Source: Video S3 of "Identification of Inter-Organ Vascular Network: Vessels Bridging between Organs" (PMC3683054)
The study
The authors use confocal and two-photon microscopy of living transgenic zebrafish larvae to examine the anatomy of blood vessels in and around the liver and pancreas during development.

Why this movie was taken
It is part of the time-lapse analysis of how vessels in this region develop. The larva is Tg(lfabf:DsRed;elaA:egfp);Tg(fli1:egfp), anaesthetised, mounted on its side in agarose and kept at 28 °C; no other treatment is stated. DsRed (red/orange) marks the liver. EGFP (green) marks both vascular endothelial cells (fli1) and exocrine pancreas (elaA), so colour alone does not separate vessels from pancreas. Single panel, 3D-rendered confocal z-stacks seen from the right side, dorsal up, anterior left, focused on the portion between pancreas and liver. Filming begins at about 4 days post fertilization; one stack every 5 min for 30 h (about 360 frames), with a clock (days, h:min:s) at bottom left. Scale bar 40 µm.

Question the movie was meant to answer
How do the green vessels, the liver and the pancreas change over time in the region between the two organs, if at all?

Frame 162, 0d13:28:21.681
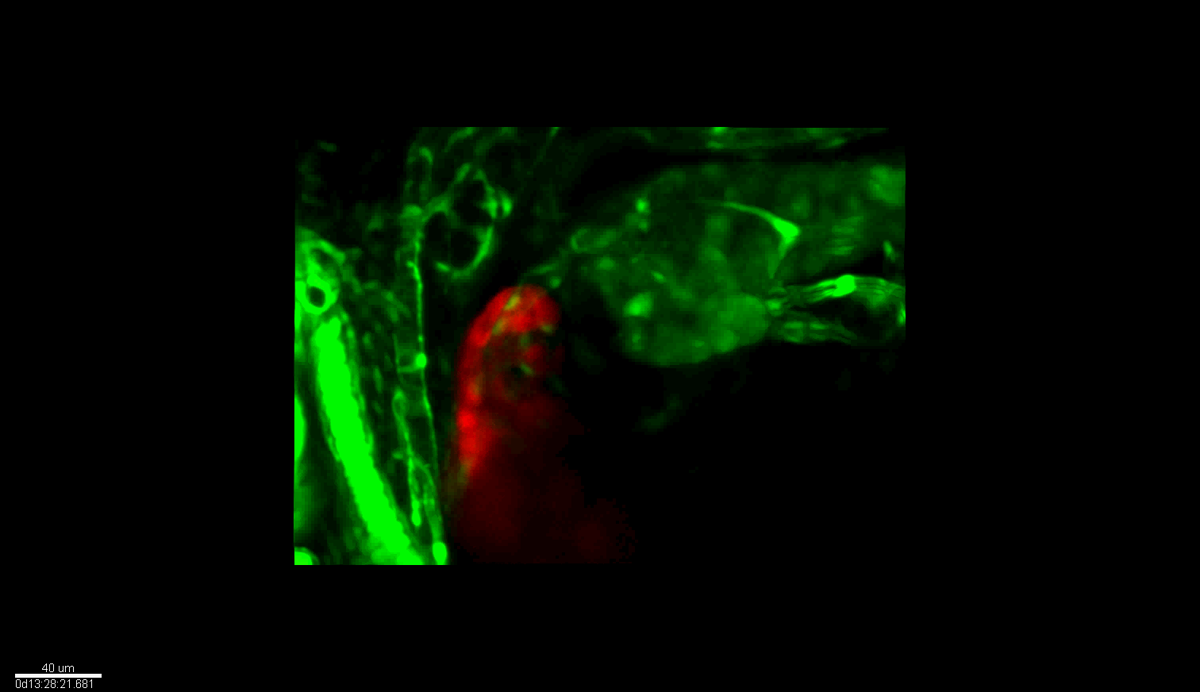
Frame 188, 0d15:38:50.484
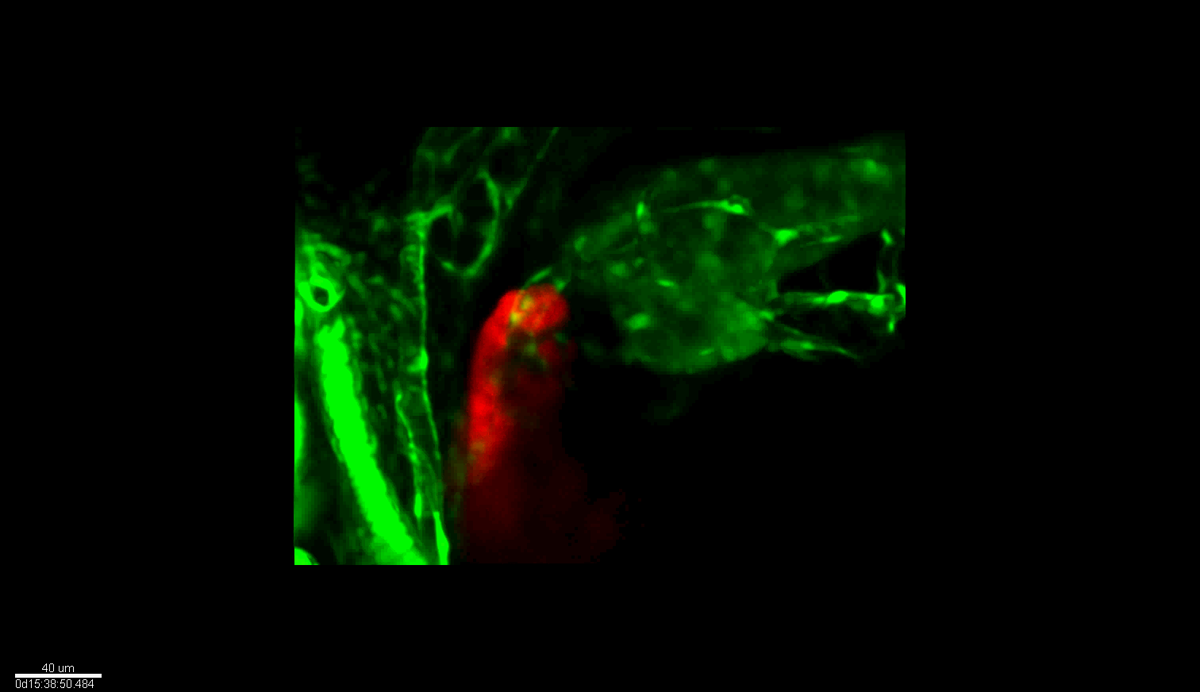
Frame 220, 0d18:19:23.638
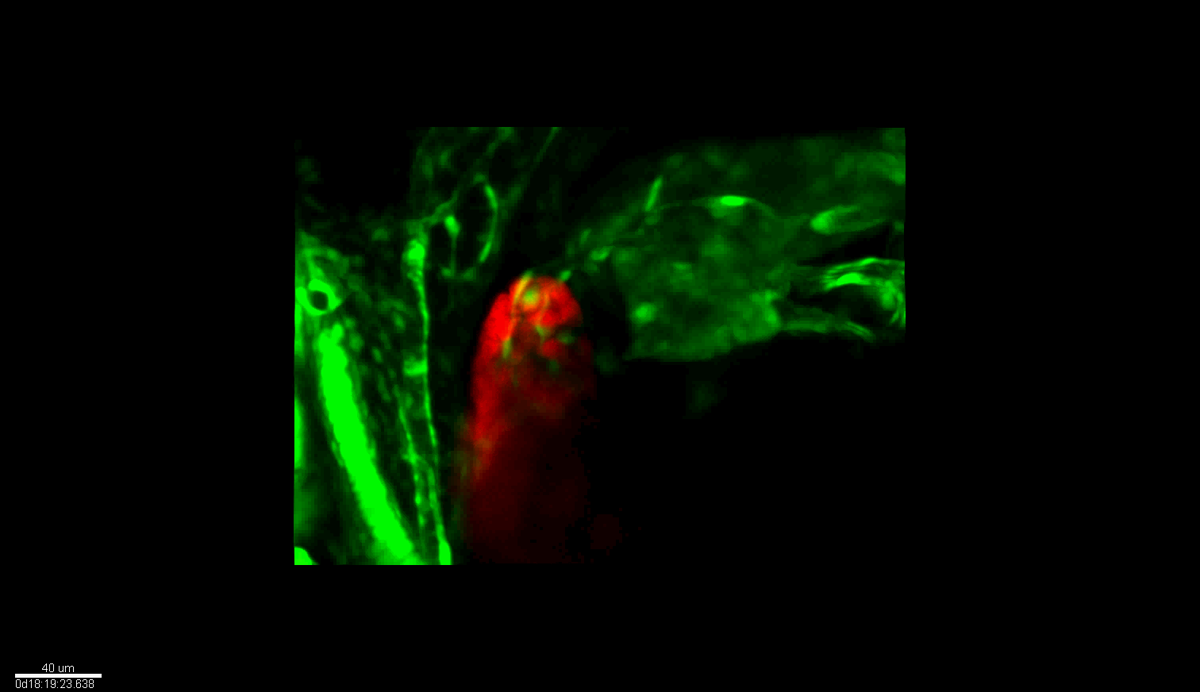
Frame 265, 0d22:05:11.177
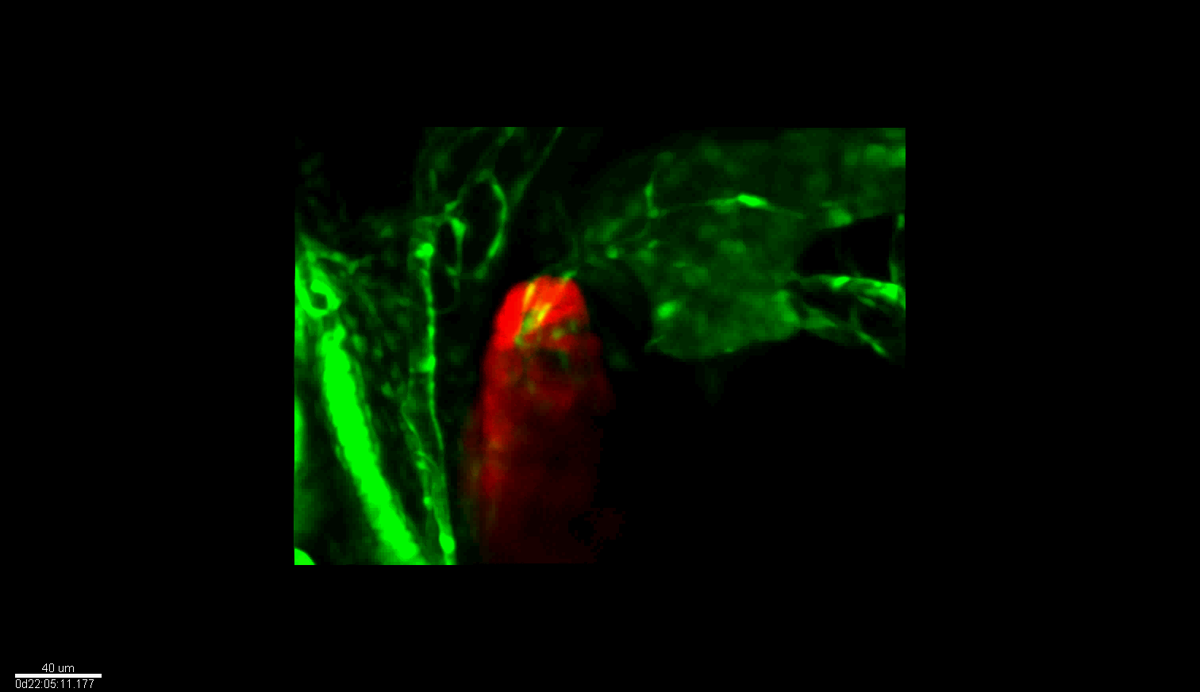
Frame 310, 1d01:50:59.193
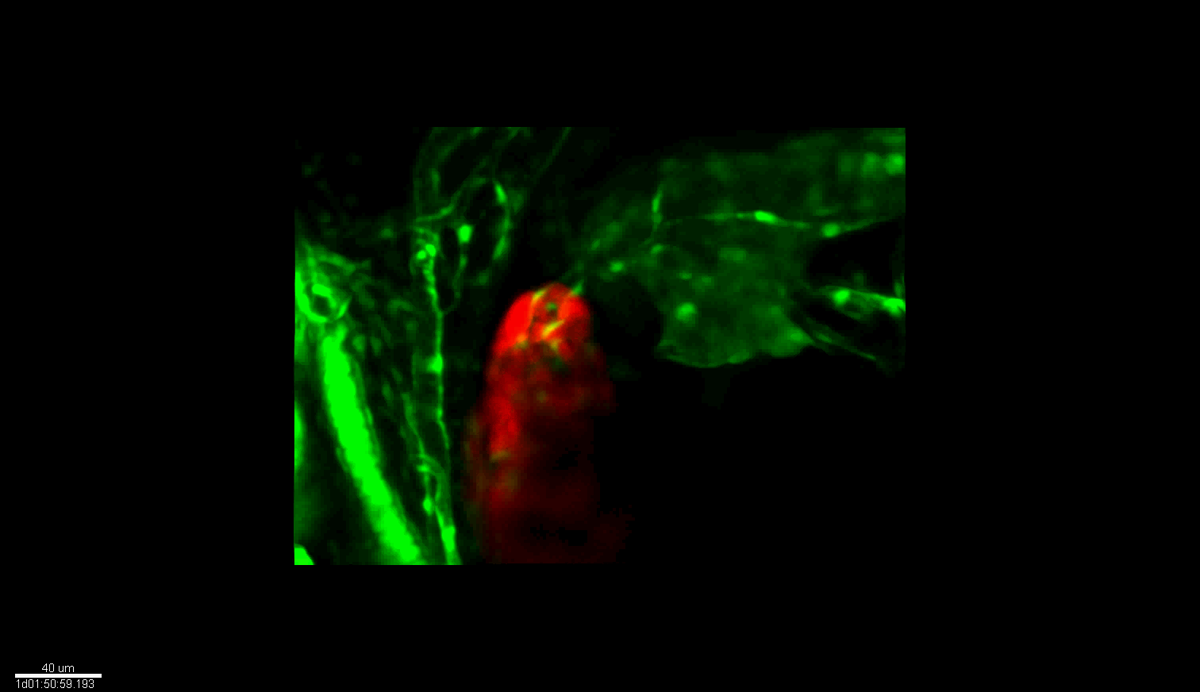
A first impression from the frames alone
A late endothelial sprout leaves an existing loop and joins the descending vessel. Seen: by about frame 214 a fine beaded filament projects below the loop rim. It shows a small knob or fork at its tip. From about frame 240 a thinner thread runs to the descending vessel, and by frames 267-288 a curved connection is visible without an obvious break. The loop and descending vessel stay in view and in place, so this is the movie's best case for true sprouting and anastomosis. Established: tip cells extend thin processes before fusing. Inference: the larva is still adding vessel connections at about 5 days, outside both glands. Overlap in the projection is the main alternative.

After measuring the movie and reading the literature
Late vessel sprout appears to join its neighbour
In one zebrafish larva about five days old, a thin vessel sprout just in front of the liver grows down to a neighbouring vessel, appears to join it, and over the next nine hours or so thickens and takes on a two-walled look while an older side-link disappears.

The decisive test, whether the sprout and the vessel touch in the same optical slice, cannot be made on this rendered movie. Everything here is one event in one larva, and the fusion is therefore probable, not shown.

A new outgrowth is well supported. Before about 17 h no sharp line lies below the loop: ridge prominence is 0.1 grey levels over frames 110-204, against 17 at frames 223-262 and 34 later, with control rows near zero after frame 222 (those rows read 4.3 during onset). The line appears in kymographs at about frame 206 and moves with its neighbours.

Two details of the first reading need correcting. The filament does not bud from the ventral rim. It extends a process hanging from a bright cell body at the loop's dorsal bar, and it crosses the rim only in projection. A side thread also reaches the descending vessel earlier than stated, by about frames 222-226 as judged by eye. The link then stays above background in every frame from 265 to 320, though haze made this measure unreliable for dating contact.

After the first reader's last frame, the sprout widens from 2.3 to 6.3 um while its neighbour hardly changes. Its shaft shows two walls with a dimmer centre in 18-19 of 24 frames from 337 on, against 0-1 of 104 earlier. Close to the joint this holds in only 8 of 24, so a continuous open tube is not shown. The older link between rim and vessel thins to a thread at frame 305 and is gone by 315.

One argument for attachment failed. The descending vessel was already bent toward the sprout before contact, by about 2 px, and bends only slightly more afterwards. What favours fusion over overlap is that the filament stops at the vessel and remains there, thickening, for over 11 h. Replacement of the old link by the new one is a sequence in time; cause and blood flow are untested.

The paper does not describe this. Its text uses the movie for the liver-to-pancreas vessel, and Figure 5A shows part of the loop, unlabelled, ending at 16 h. Figures 1-4 and S1 show other regions. Neither of the two other movies opened has a comparable field.

The kind of event is known. In the zebrafish eye a sprout joins an existing vessel in a Y and an older limb is pruned; the gut plexus fuses and prunes through last cytoplasmic threads; pectoral-fin vessels explore before fusing by 68 hpf. Only the place and age are left as new. Original z-slices, then several larvae with junction and blood-cell labels, would decide it.

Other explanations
1) Projection overlap, no true contact: about 0.18. For: no z data; the sprout itself visibly crosses the loop rim in projection; the vessel's bend predates contact and walls are weak at the joint. Against: the filament stops at the vessel and the meeting point persists from about frame 226 to 360.
2) A pre-existing collapsed or deeper vessel refilling or rising into view: about 0.04. For: haze below the rim in frames 1-190 and a short process inside the loop from about frame 90. Against: no sharp ridge in frames 110-204, then a tip that extends, retracts and turns.
3) Process of a fli1+ non-vascular cell: about 0.03. For: colour cannot identify cell type, and S4 holds a stable process from a bright branched cell. Against: this one persists over 11 h and widens to two walls.
4) Drift, focus or spliced frames: below 0.01-0.02. Neighbours stay sharp; no duplicates.
5) For the lumen claim only: two parallel cells or cords, about 0.4.

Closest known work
Nearest: PMC3795766 (opened at passages), zebrafish eye: a new sprout connects to a perfused vessel to give a Y, flow reroutes, and the older limb becomes unicellular and detaches. Same: sprout, Y shape, loss of an older link. Different: eye, 32-48 hpf, flow and junctions imaged; here about 5 dpf, and the link lost is the loop-rim link, not a limb of the joined vessel.
PMC4401649 (opened at passages): subintestinal plexus fusion, then pruning in which the last connection is a single cytoplasmic extension, like the thread at frame 305. Different site and mostly earlier.
PMC11855996 (opened): pectoral fin vessel c sends several filopodia, only target-directed ones survive, and it fuses with an intersegmental vessel by 68 hpf. Possibly a nearby body region; different target, about two days earlier.
PMC3419171 (abstract only): midbrain loops pruned at 1.5-7.5 dpf.
Left as new: only this site and age, in one larva. No report of this connection found (searches 15, 16, 24, 29-31, 34).

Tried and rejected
Checks cropped the pancreas by mistake and are not used. Weakest-link timing of first contact: 31% false positives in haze. Late weakest-link values (frames 325-360): wrong structure traced in 27 of 36 frames. The right-rim trace was ambiguous; no claim on its timing. Bend of the joined vessel as proof of attachment: already present before contact, dropped. Narrowing of the descending vessel below the joint: suggested by eye, but width showed no decrease (5-7 px), dropped. An open tube through the joint: two walls in only 8 of 24 frames, dropped. Vessel naming was not possible.

